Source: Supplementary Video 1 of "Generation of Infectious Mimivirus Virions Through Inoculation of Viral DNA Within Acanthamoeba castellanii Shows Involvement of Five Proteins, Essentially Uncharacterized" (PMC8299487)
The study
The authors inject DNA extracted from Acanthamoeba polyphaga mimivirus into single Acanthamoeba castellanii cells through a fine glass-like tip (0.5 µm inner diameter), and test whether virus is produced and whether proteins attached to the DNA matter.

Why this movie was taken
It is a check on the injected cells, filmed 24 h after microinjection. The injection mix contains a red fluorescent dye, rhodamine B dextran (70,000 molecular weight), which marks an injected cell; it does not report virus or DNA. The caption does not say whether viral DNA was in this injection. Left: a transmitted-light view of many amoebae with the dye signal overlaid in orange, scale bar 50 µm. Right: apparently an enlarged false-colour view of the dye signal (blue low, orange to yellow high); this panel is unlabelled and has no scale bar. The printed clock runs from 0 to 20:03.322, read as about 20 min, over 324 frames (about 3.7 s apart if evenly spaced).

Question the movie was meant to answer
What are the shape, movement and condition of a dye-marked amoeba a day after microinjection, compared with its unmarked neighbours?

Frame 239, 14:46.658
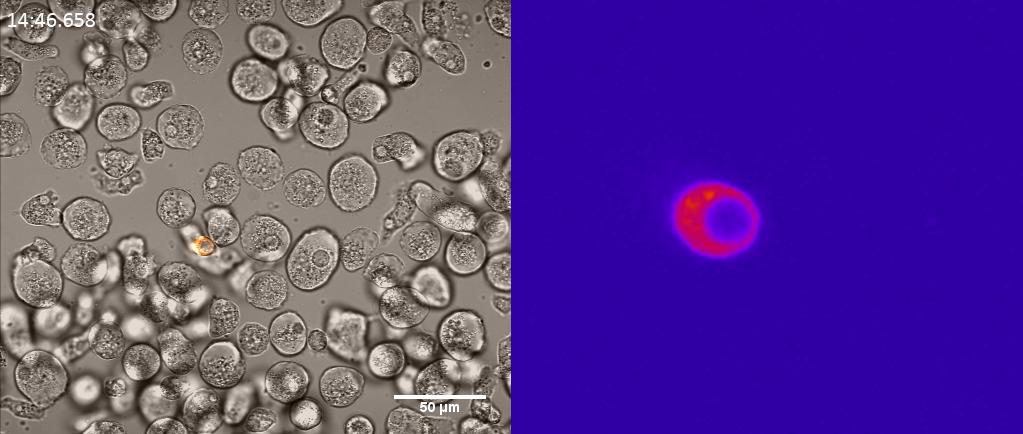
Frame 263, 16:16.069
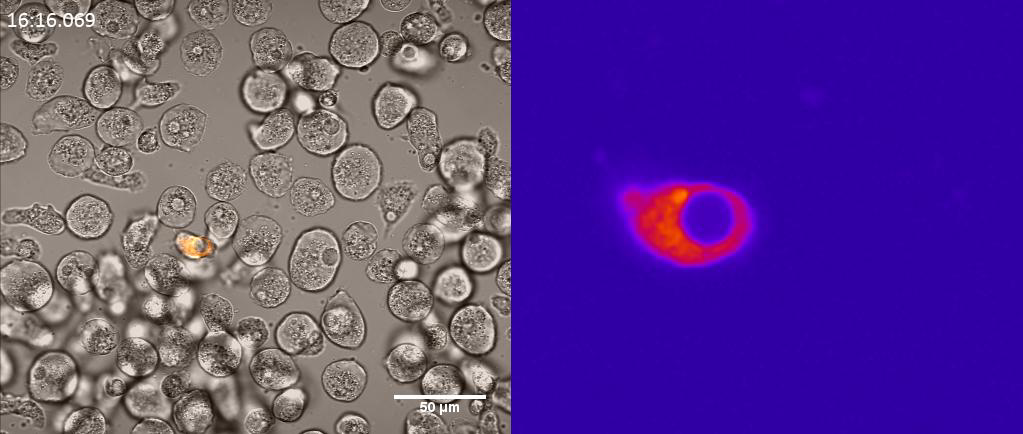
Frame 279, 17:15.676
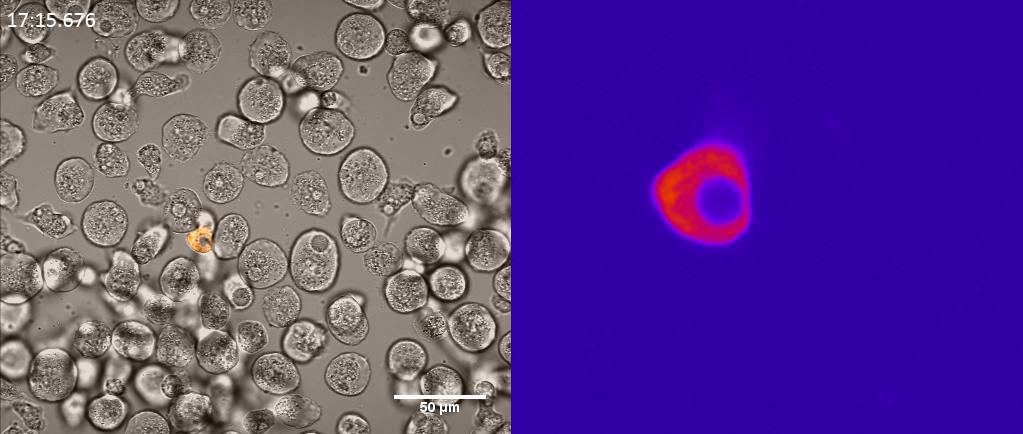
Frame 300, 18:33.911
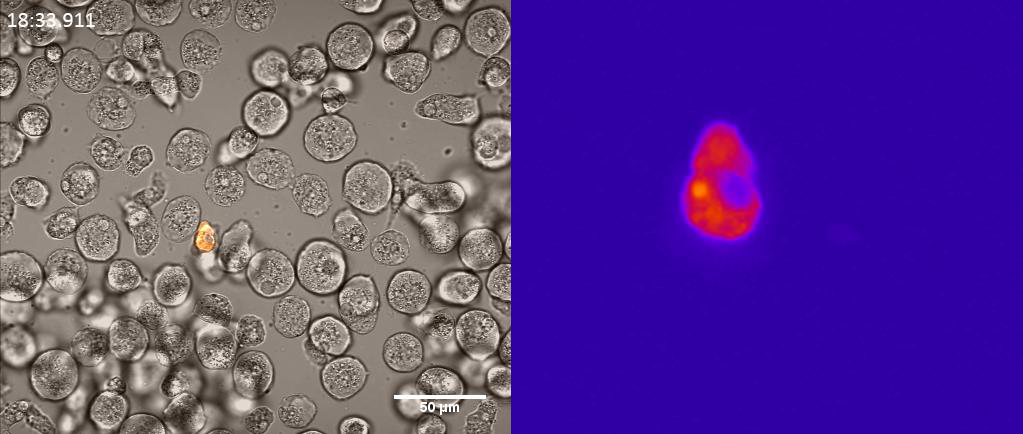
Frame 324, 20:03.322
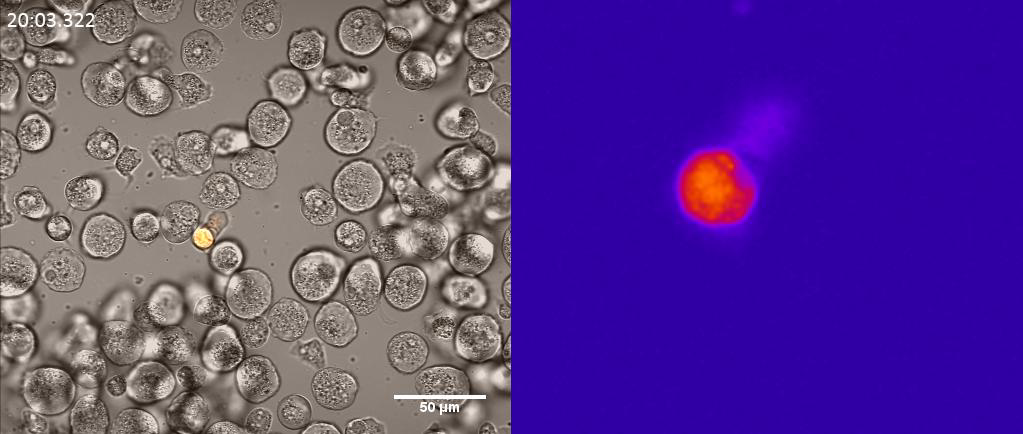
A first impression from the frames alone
The long-lived dextran-free compartment is lost at the cell edge as a clear lobe grows beside it. Seen: the 6–7 µm compartment persists for about 17 min, narrows by about frame 287, lies at the edge as an open-looking notch by frame 296, and has no visible void in the dextran ball by frame 314. From about frame 303 a smooth lobe grows beside that notch, reaching about 13 by 8 µm and carrying only dim dextran. Known: contractile vacuole discharge in Acanthamoeba is normally abrupt. Inference: the shared place and time suggest a link. The compartment may bulge outward, empty slowly, or leave a weak cortical patch that blebs. Rolling of the cell plus an unrelated hyaline lobe is the main rival.

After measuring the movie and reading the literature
Vacuole fades from view beside clear lobe
In one dye-marked amoeba a clear vacuole followed for about 17 minutes shrinks and fades from the imaged slice while a clear lobe grows on the same side, but one cell seen in one slice cannot show whether the vacuole emptied or turned out of view, or that the two events are linked.

The tests that would settle this, a z-stack, a vacuole-membrane marker and further cells, do not exist for this movie. What follows concerns one amoeba and one event.

The cell carries a large dye-free vacuole, like those in the paper's Figure 3. It measures about 6.6 µm for most of the recording. From frame 281 its section narrows, and in one 3.7 s step at 286-287 it halves from 27 to 14 µm2. It forms an edge notch at 293-296, is enclosed again and somewhat larger at 298-305, fades by 308 and is not seen as an enclosed void at 311-314; a notch returns at 317-320. A clear lobe grows on that side from about 304, preceded by small projections at 292-298. It contains some dye. The described sequence is thus present, but not as a single clean loss, and the lobe's start is not sharp.

Did the vacuole empty? The evidence is mixed. Against emptying, the slice does not hold the whole cell, since total signal varies fivefold; 6 of 6 earlier dips recovered; and a pale disc persists in transmitted light at 300-307. For emptying, a size-matched comparison separates the event clearly: 13 of 13 late frames have a void of 20 µm2 or less, against 0 of 75 earlier frames with the same cell section. No field-wide focus jump accompanies the step. I put movement through the slice at about 50% and real partial emptying at about 38%. Both are ordinary: vacuole expulsion is filmed in this species, and incomplete emptying with refilling is described in a Dictyostelium mutant.

Did emptying cause the lobe? This is untested and not supported. In 5 of 6 earlier dim-lobe episodes the vacuole stayed intact, and one unmarked neighbour extended a clear lobe in the same minutes. On the other side, 3 of 6 earlier dips fall in or touch a single long lobe episode, so some association through cell shape change is possible. I give a causal link 7%.

The source paper says only that shape, movement and viability at 24 h resembled non-injected cells, and describes pseudopod activity and weak adhesion. What remains unreported is the coincidence in this one cell, which by itself is of low interest.

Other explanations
1. Real partial or staged vacuole emptying, lobe unrelated, about 38% (raised after the size-matched test). For: 13/13 versus 0/75; abrupt 3.7 s step; edge position; no enclosed void at 311-314. Against: partial re-enlargement and darkening at 295-302 (refilling could also do this); no expelled fluid or membrane marker.
2. Emptying, or a weak edge left by it, causes the lobe, about 7%. For: same side, overlapping time, 1 of 1 final event; and 3 of 6 earlier dips (190-200, 218-220, 227-229) fall in or touch one lobe episode (194-227). Against: 5 of 6 earlier lobe episodes had no dip; 3 of 6 earlier dips (14-17, 109, 129-130) lie outside the above-40 µm2 episodes; the step (287) precedes the sustained lobe (304) by about 1 min. A shared cause such as whole-cell shape change is not separated.
3. Void bulges out and becomes the lobe, about 3%. Against: pale disc inside the ball and lobe both visible at 304-307; lobe carries dye.
4. Lobe belongs to another cell, about 2%. Against: dye within its outline; some out-of-slice blur cannot be excluded.
Repeated frames or colour display as cause: not supported.

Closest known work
Nearest, opened in passages: PMC10100856, A. castellanii contractile vacuoles periodically collapse and are filmed expelling contents. Same organism and plausibly same organelle; differs in having bacteria, 15 s frames and no lobe in the passages read.
PMC7262877 (opened): Dictyostelium copine mutant, vacuoles larger, longer-lived and sometimes refilling before complete emptying; resembles rival 1, different amoeba and genotype.
PMC10100661 (opened): A. castellanii under giant-virus infection, imaged at several focus positions for intracellular structures; contractile vacuoles seen until just before bursting with mimivirus; no lobe.
PMC9344532 (opened): Dictyostelium vacuole at the rear of migrating cells and its discharge; no lobe at the site in passages read.
PMC13064307 (opened): clear Dictyostelium protrusions can be actin-rich, so clear does not mean bleb.
PMC9037949, PMC5532237 (not opened, abstracts): Dictyostelium bleb sites.
Left as new: only the coincidence, in one cell, of a shrinking void and a same-side lobe.

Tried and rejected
My first verdict of optical artefact at 65% was lowered after the size-matched test went against it. First void segmentation merged open notches with outside; replaced by a tracker, invalid after frame 306 (its 54.7 µm2 recovery after the final dip in a check is a tracking error). Lobe-to-void angles discarded as biased (seen). Field focus jump at 286-287 not found, though that measure was not tested on a known focus jump. Halo from the bright ball as sole source of lobe signal rejected. Long persistence as abnormal not accepted: 1 unmarked neighbour shows a similar vacuole in 5 of 5 sampled frames from 1 to 120, about 7 min, fainter at 150; not tracked between samples. Seven literature searches gave no title or opening linking discharge to a lobe at the same site; weak evidence of absence.

